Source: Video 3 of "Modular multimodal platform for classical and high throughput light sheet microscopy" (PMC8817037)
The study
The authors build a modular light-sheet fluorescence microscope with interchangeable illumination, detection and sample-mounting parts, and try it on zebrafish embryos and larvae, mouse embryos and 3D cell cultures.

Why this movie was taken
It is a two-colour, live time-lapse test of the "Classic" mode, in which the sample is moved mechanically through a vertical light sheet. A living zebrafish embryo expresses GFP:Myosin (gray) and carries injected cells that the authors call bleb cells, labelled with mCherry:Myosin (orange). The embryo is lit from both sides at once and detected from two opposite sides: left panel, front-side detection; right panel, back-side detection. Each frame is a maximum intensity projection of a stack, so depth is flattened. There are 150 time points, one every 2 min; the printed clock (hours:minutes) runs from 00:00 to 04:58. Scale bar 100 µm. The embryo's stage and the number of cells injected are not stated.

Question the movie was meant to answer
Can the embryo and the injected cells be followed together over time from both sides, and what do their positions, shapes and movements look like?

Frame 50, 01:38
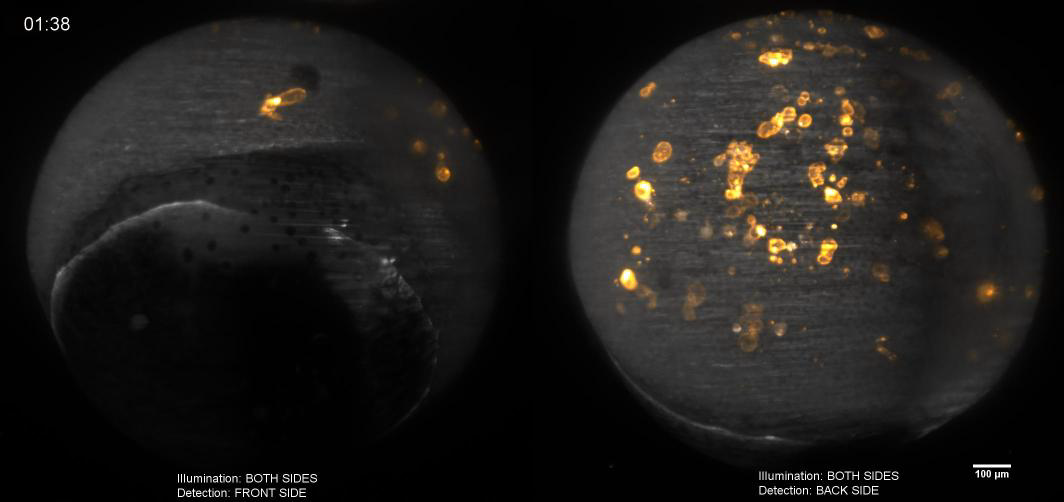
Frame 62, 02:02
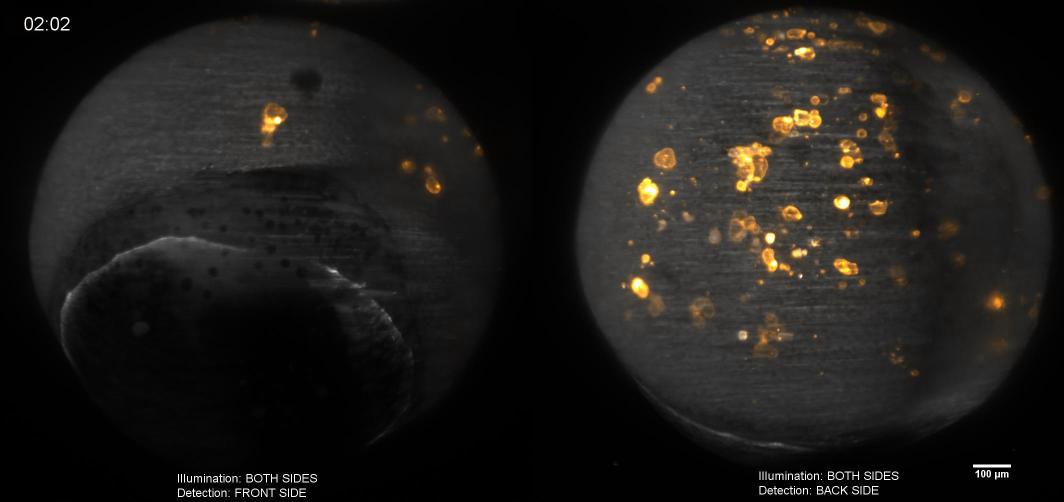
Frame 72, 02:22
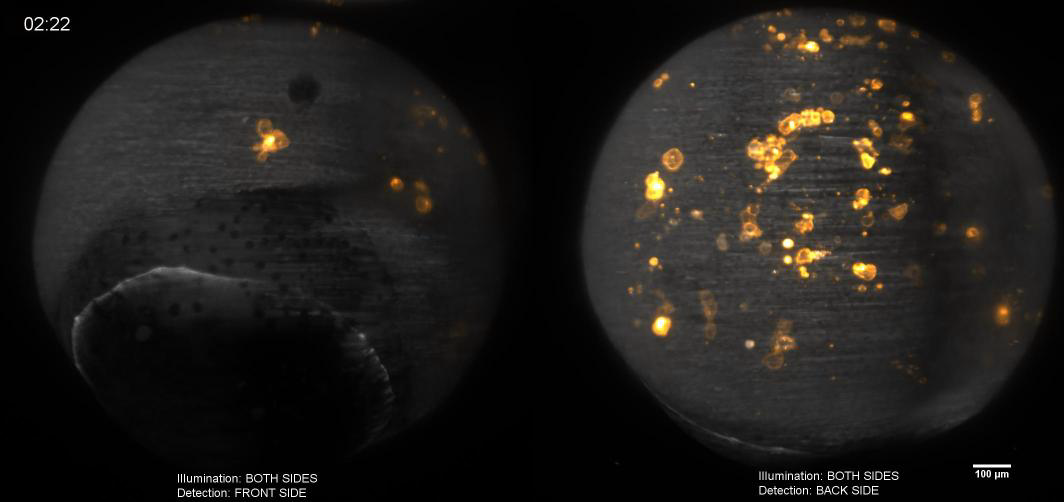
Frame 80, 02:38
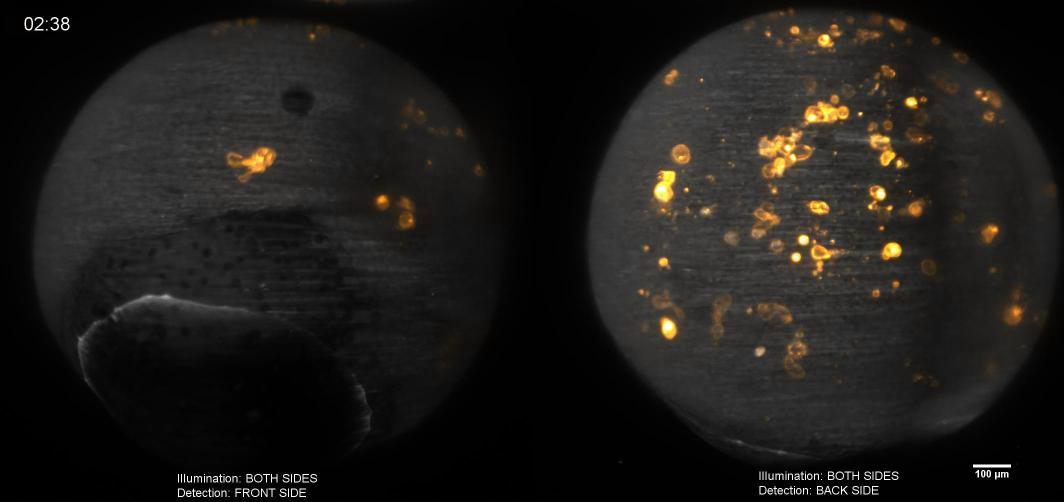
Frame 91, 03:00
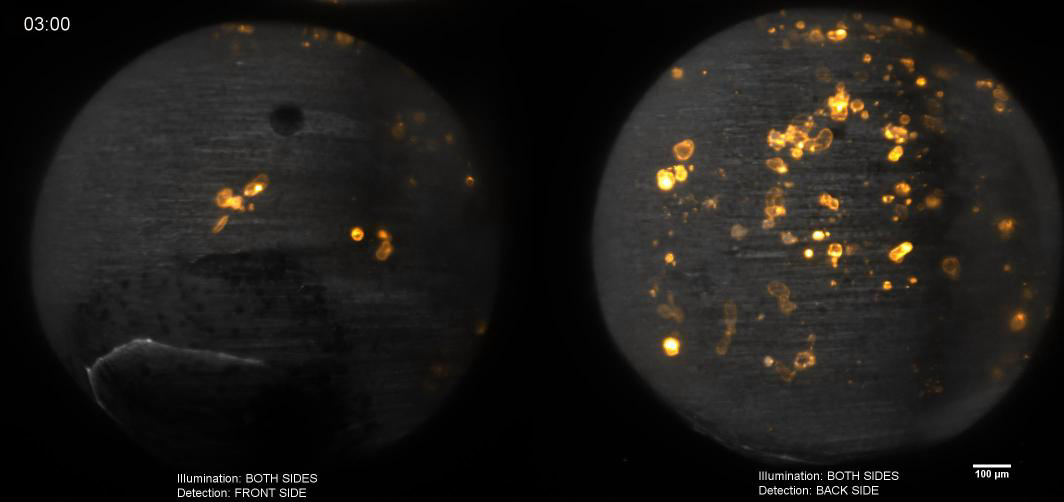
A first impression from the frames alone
A round hole-like dark disc opens as the margin starts advancing and closes as epiboly ends. Seen: a dark disc becomes distinct by about 01:24, grows rounder and sharper until about 03:56, drifts slowly yolkward, then shrinks to nothing by about 04:34. While shrinking it stops drifting and moves slightly back toward the animal side, as if its yolkward edge closes faster. No GFP:Myosin ring borders it. Its life roughly spans the phase of steady margin advance. Known: epithelial wounds often close with an actomyosin purse string. Inference: it may be a gap in the deep-cell layer beneath an intact surface layer, held open by tissue tension and sealed when pulling eases. The missing ring fits that better than a surface wound. A dark inclusion, an injection scar or a shadow remain possible.

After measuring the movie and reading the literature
One dark disc opens and closes in gastrula
In one living zebrafish embryo that had received injected cells, one round dark window opened in the spreading tissue, drifted with it for over two hours, then filled in mainly from one side and vanished, but the flattened images cannot prove that it is a hole.

The decisive tests are missing: there are no unprojected planes and no layer marker, so what this disc is cannot be proved, and nothing here tests its cause.

During epiboly the zebrafish blastoderm spreads over the yolk as a thin surface layer with deep cells beneath. In 1 embryo carrying injected cells, 1 round dark disc appears in the GFP:Myosin signal well behind the deep-cell front. It is faint from frame 31, clear from 40, largest at 119 (03:56) and gone by 136. Its area rises from 296 to 991 px, about 2.5-fold after a rough tilt correction. It then shrinks with its animal-side edge nearly fixed while the yolkward and left edges move in. The rim average never exceeds its surroundings, so no continuous myosin ring is resolved, though bright grains appear late. The first reader's observation stands.

The best reading is a gap in the deep-cell layer, at about 50%. The disc is nearly as dim as the deep-cell-free belt ahead of the front, and far above bare yolk. It drifts and stops with nearby texture, though some matches are weak. A lighter wedge crosses it, and grains later fill it. Light passes it without a dark wake.

Three measurements count against, or only partly support, this. The disc is darker and smoother than the belt in 6 of 6 frames. The light-path brightening beat all other positions in only 9 of 14 frames. No yolk nuclei are seen inside. An unlabelled body, such as a yolk bulge or fluid pocket, therefore stays at about 30%, and a surface-cell defect at about 12%.

The mechanical idea, held open by tension and sealed when pulling eases, is not supported: area growth does not follow front speed (r = 0.23, 12 intervals), and closing starts while the front still moves.

The disc opens touching an injected pair. One small back-view spot also appears and mostly fades, and another dark patch lies beside injected cells, but that side is crowded. None of 2 other movies opened showed a comparable drifting disc; they use other reporters and were only sampled. Injection damage and ordinary variation cannot be separated from one embryo.

The paper uses the movie as a demonstration. Figures 3 and 5, Supplementary Figure 5 and the passages found by keyword do not show or mention the disc. The nearest paper opened reports layer separation after cofilin loss. What would be new is one transient round opening in one injected embryo, if it is a hole. Sizes in micrometres are uncertain two-fold because the printed bar implies a 1.3 mm embryo.

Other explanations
Unlabelled body (yolk bulge, droplet, fluid pocket, or GFP-negative donor lump), about 30%. For: round, smoother and darker than the belt in 6 of 6 frames, light-transmitting. Against: 2.5-fold growth, a wedge of signal across it, grainy filling, and one-sided closure. A retracting yolk bulge or fluid pocket remains open.

Gap, dying or extruding cell in the surface layer, about 12%. For: about the size of one flat surface cell (from general knowledge), and late bright grains with a small remnant. Against: no resolved myosin ring for over 2 h, and bright deep cells beneath should show in a maximum projection.

Debris, shadow or light-sheet pattern, about 5%. Against: it moves with tissue, has no dark wake, and is gone within about 32 min of its maximum.

Compression, splice or bleaching, under 3%. The track is smooth over about 95 frames; compression blocks do distort the early lower edge.

Cause: injection scar or donor-cell disturbance is plausible and untested. The 1 front disc opens touching an mCherry pair but persists after the pair moves away. The 2 back spots also adjoin mCherry cells, on a side so crowded that this means little.

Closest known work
Nearest opened: PMC3008747 (passages). Cofilin-1 knockdown gives a gap between deep cells and the surface layer, and separated margins. Same: loss of deep-cell contact in a zebrafish gastrula. Different: not a transient round opening behind the front. What would be left as new is only one round transient disc in one injected embryo, if it is a hole.

PMC8481280 (passages): gastrula strain maps; no evacuated hole in the passages returned.

PMC3102083 (passages): intercellular bridges; no tissue hole in the passages returned.

PMC4510701 and PMC4309897 (abstracts only): epithelial gap closure by crawling or an actomyosin cable.

PMC8055543 (abstract only): blastoderm rigidity and connectivity.

PMC4328143 (abstract only): stable-bleb cells, probably the donor-cell type (inference).

From memory, not tested: the deep-cell-poor 'evacuation zone' of the late ventral gastrula, which could make this ordinary.

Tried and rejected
Area growth against deep-cell front speed: r = 0.23, 12 intervals, no support for tension. Streak test against other positions: passed in 9 of 14 frames only; the simpler version in a check overstated it because the same rows without the disc also gave up to 1.20. Texture match 60 px below the disc, and on the right at frame 120, unreliable. Front readings at frames 118, 127-128, 130-131 and 133 jumped to wrong edges and were ignored. The detector on Supplementary Video 1 mostly hit caption text, but also dark patches near the margin and on the yolk (0.43-0.63, frames 1-10), excluded by position and not tracked, so that negative is soft; in Supplementary Video 2 it gave 0.74-0.95 with one 0.68 at an edge. The detector was weak on the small back-view spot (0.77-0.80), so similar faint spots in other movies could be missed. First script failed on an import. Ten searches (31-33 among them) found no such hole, within open-access titles and abstracts only.

